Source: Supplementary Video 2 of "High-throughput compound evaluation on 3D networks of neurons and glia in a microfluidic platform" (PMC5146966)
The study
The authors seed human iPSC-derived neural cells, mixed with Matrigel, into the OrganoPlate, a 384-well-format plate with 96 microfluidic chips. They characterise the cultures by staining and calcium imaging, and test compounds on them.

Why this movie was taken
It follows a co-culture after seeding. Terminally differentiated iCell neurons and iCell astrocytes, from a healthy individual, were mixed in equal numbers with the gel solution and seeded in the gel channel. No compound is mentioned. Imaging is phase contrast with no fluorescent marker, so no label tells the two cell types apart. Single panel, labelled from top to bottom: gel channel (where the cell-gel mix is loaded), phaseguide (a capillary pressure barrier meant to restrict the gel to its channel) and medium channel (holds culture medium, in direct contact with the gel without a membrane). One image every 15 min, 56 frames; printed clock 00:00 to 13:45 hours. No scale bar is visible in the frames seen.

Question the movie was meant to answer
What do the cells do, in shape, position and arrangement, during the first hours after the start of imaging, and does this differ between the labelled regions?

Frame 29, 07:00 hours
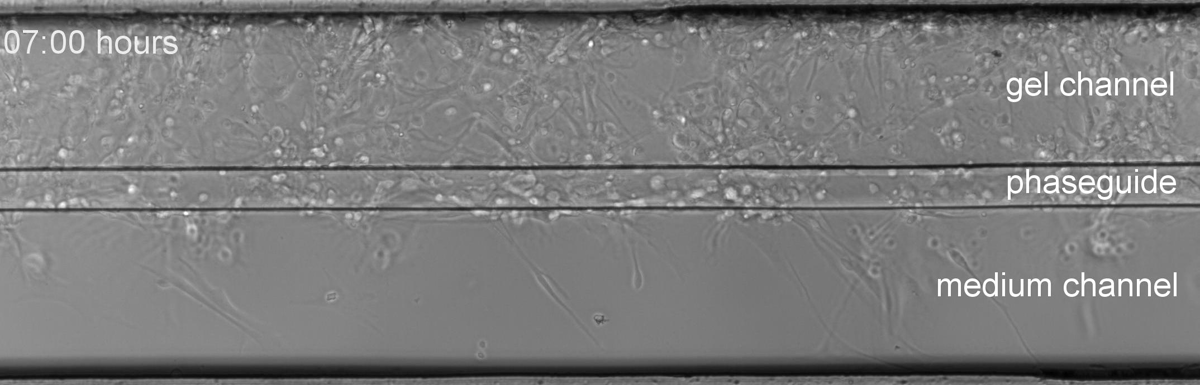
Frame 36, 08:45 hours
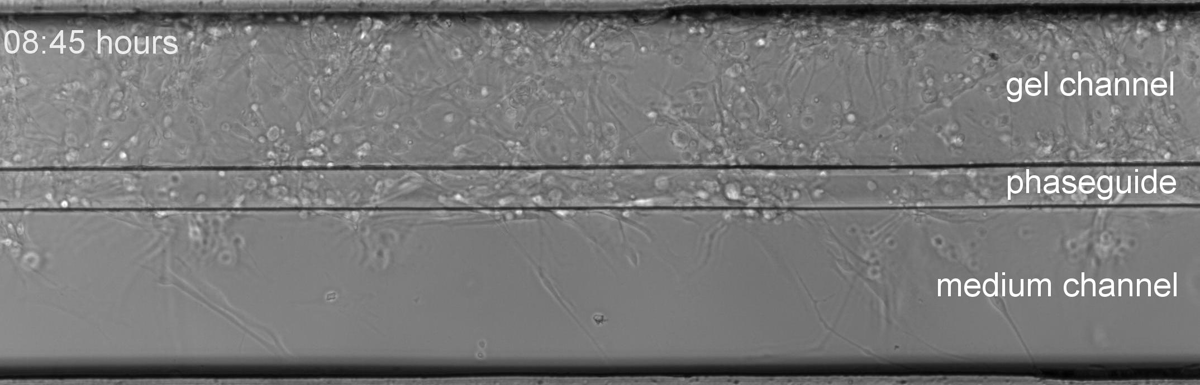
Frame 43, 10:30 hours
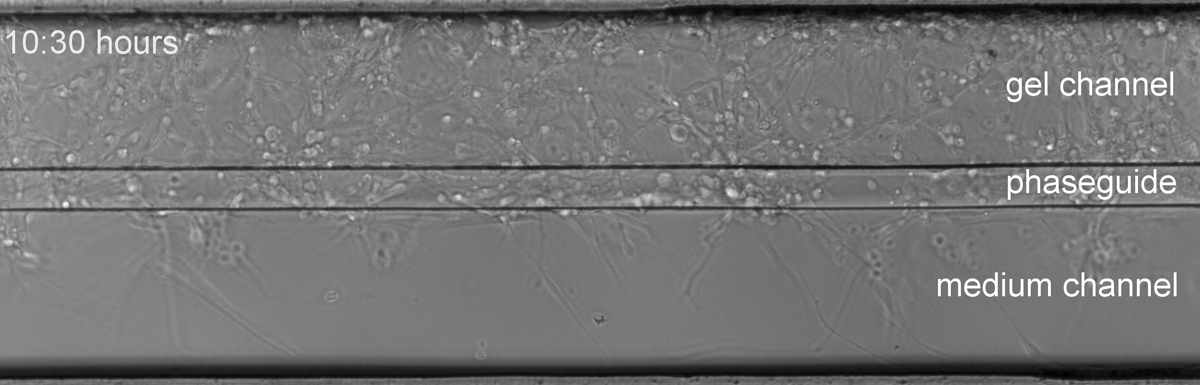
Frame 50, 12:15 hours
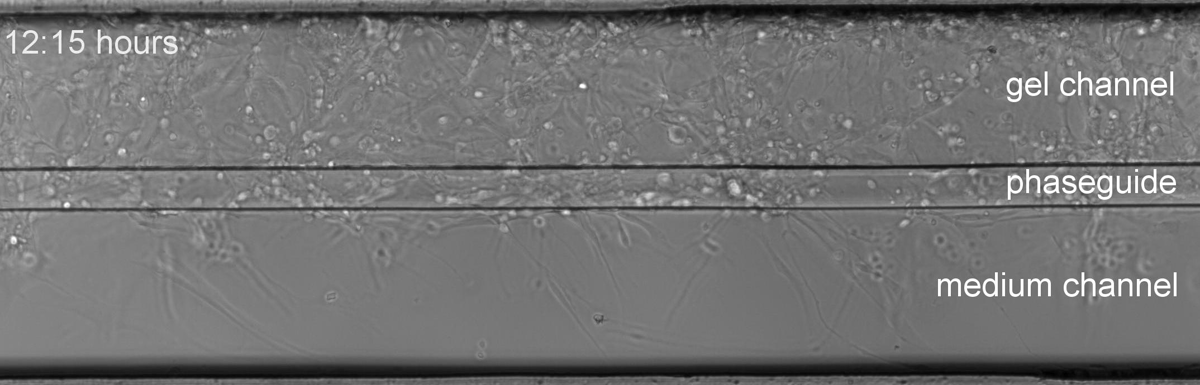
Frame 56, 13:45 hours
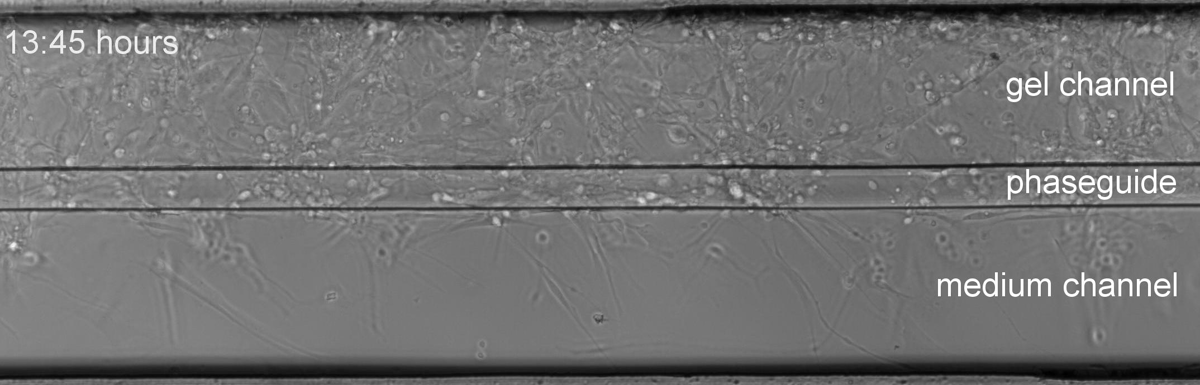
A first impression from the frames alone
A process withdraws, regrows along nearly the same line, then is replaced by a forked one in a new direction. Seen: extension by 10:00, hooking and shortening by 10:30 to 11:00, regrowth close to the old line by 12:15, withdrawal after 12:45, and a forked process at a different angle by 13:45 while the body stays put. Inference: regrowth near the earlier path suggests a retained trace, such as left-behind matrix, a retraction fibre or stable internal polarity. The later switch shows that this memory can be lost.

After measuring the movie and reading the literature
A cell arm withdraws and regrows its path
One cell pulled back the outer part of a long arm and grew it again within about 2-3 pixels of the old line, and later sent out a forked second arm along a line it had already tried two and a half hours earlier; why the line was reused cannot be told.

What went against the reading comes first. I had proposed that the arm simply grew straight on from a stub left in place. Tested over 100 choices of stub rows and frames, a straight line landed within 3 px of the regrown outer path in only 20, with a median error of 6 px; a curved fit did worse. The cause of the path reuse is therefore open. The tests that would decide it, a membrane label, a matrix stain, more cells and a chance baseline, cannot be run on this movie.

What is seen is one cell, two arms and three regrowths. The left arm is fully extended at 10:00-10:15, shortens until 11:15, regrows by 12:15-12:45 and is largely withdrawn again by 13:45. In this one regrowth the outer line lies on average 1.8-3.2 px from the old one, against 1.4 px between two adjacent extended frames. The other two regrowths also agree with their earlier lines, but only over about 10-15 px near the base, too short to say much. Drift is negligible and debris stays equally sharp.

Two parts of the first description need correction. The withdrawal was partial: the inner arm never left its line, and a faint thin line continued just beyond it where nothing had been before. Farther out no trail was visible, but one with less than about a third of the arm's contrast would be missed. And the final forked arm was not a new choice of direction: a right arm was already out on that line at 11:15, withdrew, regrew from 12:00 and coexisted with the left arm before forking by 13:30. So the evidence does not show memory being lost. The body also shifted by about 10 px between 11:15 and 12:00.

The most likely account is regrowth along an attached remnant, part of it too faint to see. A shared external guide, such as the curved gel surface of Fig. 1b or a neighbour's process, and a deposited trace remain possible. Cell type is unknown. The arm lengths do not oppose each other significantly (p = 0.21).

The source paper uses the movie only to say that co-cultures form networks; all five figures and the supplement were opened and none shows this event. Its other opened movies cannot test it. The outcomes are already listed in print: regrowth along retraction fibres, growth in a new direction, or both with the old arm kept. Footprint guidance is shown for whole epithelial cells. This is a clear single example, not a new finding.

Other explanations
(a) Shared external guide (gel surface as drawn in Fig. 1b, or a neighbour's process meeting the shaft near (680,280)): about 20%. For: it would give the same curve twice; the neighbour is visible in about frames 34-46, and the faint line could be its tip. Against: the neighbour's visible part does not reach the outer half; the gel surface is not visible. (b) Trace without an attached remnant (deposited matrix, channel in the gel), the reader's memory: about 15%. For: overlap within 2-3 px where no trail is seen, and failure of stub extrapolation. Against: no stain, limited sensitivity, n = 1. (c) Repeatable growth shape or chance from an unchanged stub: about 10%. For: stub retained. Against: extrapolations mostly miss, though these do not model a changing curvature. (d) Focus loss or two overlapping cells, the reader's own refuters: about 5% together. Against: the blunt front recedes frame by frame while debris and inner arm stay visible; both arms join at one body, though no membrane label proves it. Compatible with any of these: a migrating neuron moving its body forward and trying two leading arms. A trade-off between arms is not shown (Spearman -0.39, p = 0.21; changes -0.22, p = 0.51).

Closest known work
Nearest: PMC3705140 (opened), whose introduction lists regrowth along neurite remnants (retraction fibres), outgrowth in a completely new direction, and both with the former neurite kept as a branch. Same outcomes; differs in cell type and in concerning growth cones of NG108-15 cells. Left as new: only that one unlabelled human iPSC-derived cell shows it beside Matrigel, with reuse over a stretch where no remnant is visible. PMC7642122 (opened): cortical interneurons repeatedly extend and retract leading-process branches and move the nucleus forward; no path reuse in the passages read. PMC13538037 (opened): cortical neurons alternate neurite extension and retraction; no path-reuse claim in the passages read. PMC3911915 (opened): branch competition; not significant here. PMC8257581 (opened): whole MDCK cells follow their own footprints; the same idea as memory, tested with conditioned substrates.

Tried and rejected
Stub extrapolation as a sufficient cause: came out against (20 of 100 linear and 12 of 100 quadratic fits within 3 px); the good fits in a check were a selected subset. Visible trail in the outer half: not found, with stated sensitivity. Anticorrelated arm lengths: not significant. Earlier withdrawal (frames 30-37) as a counterexample: dropped, since the stretch both extensions covered agrees within 1.3-2.1 px and the shallower part was new ground. Right arm as independent strong support: dropped, about 10 px of overlap only. Drift or focus change: rejected. Other arms were surveyed by eye only. Cannot be run here: membrane label, matrix stain, Rac or myosin perturbation, more cells, chance baseline.

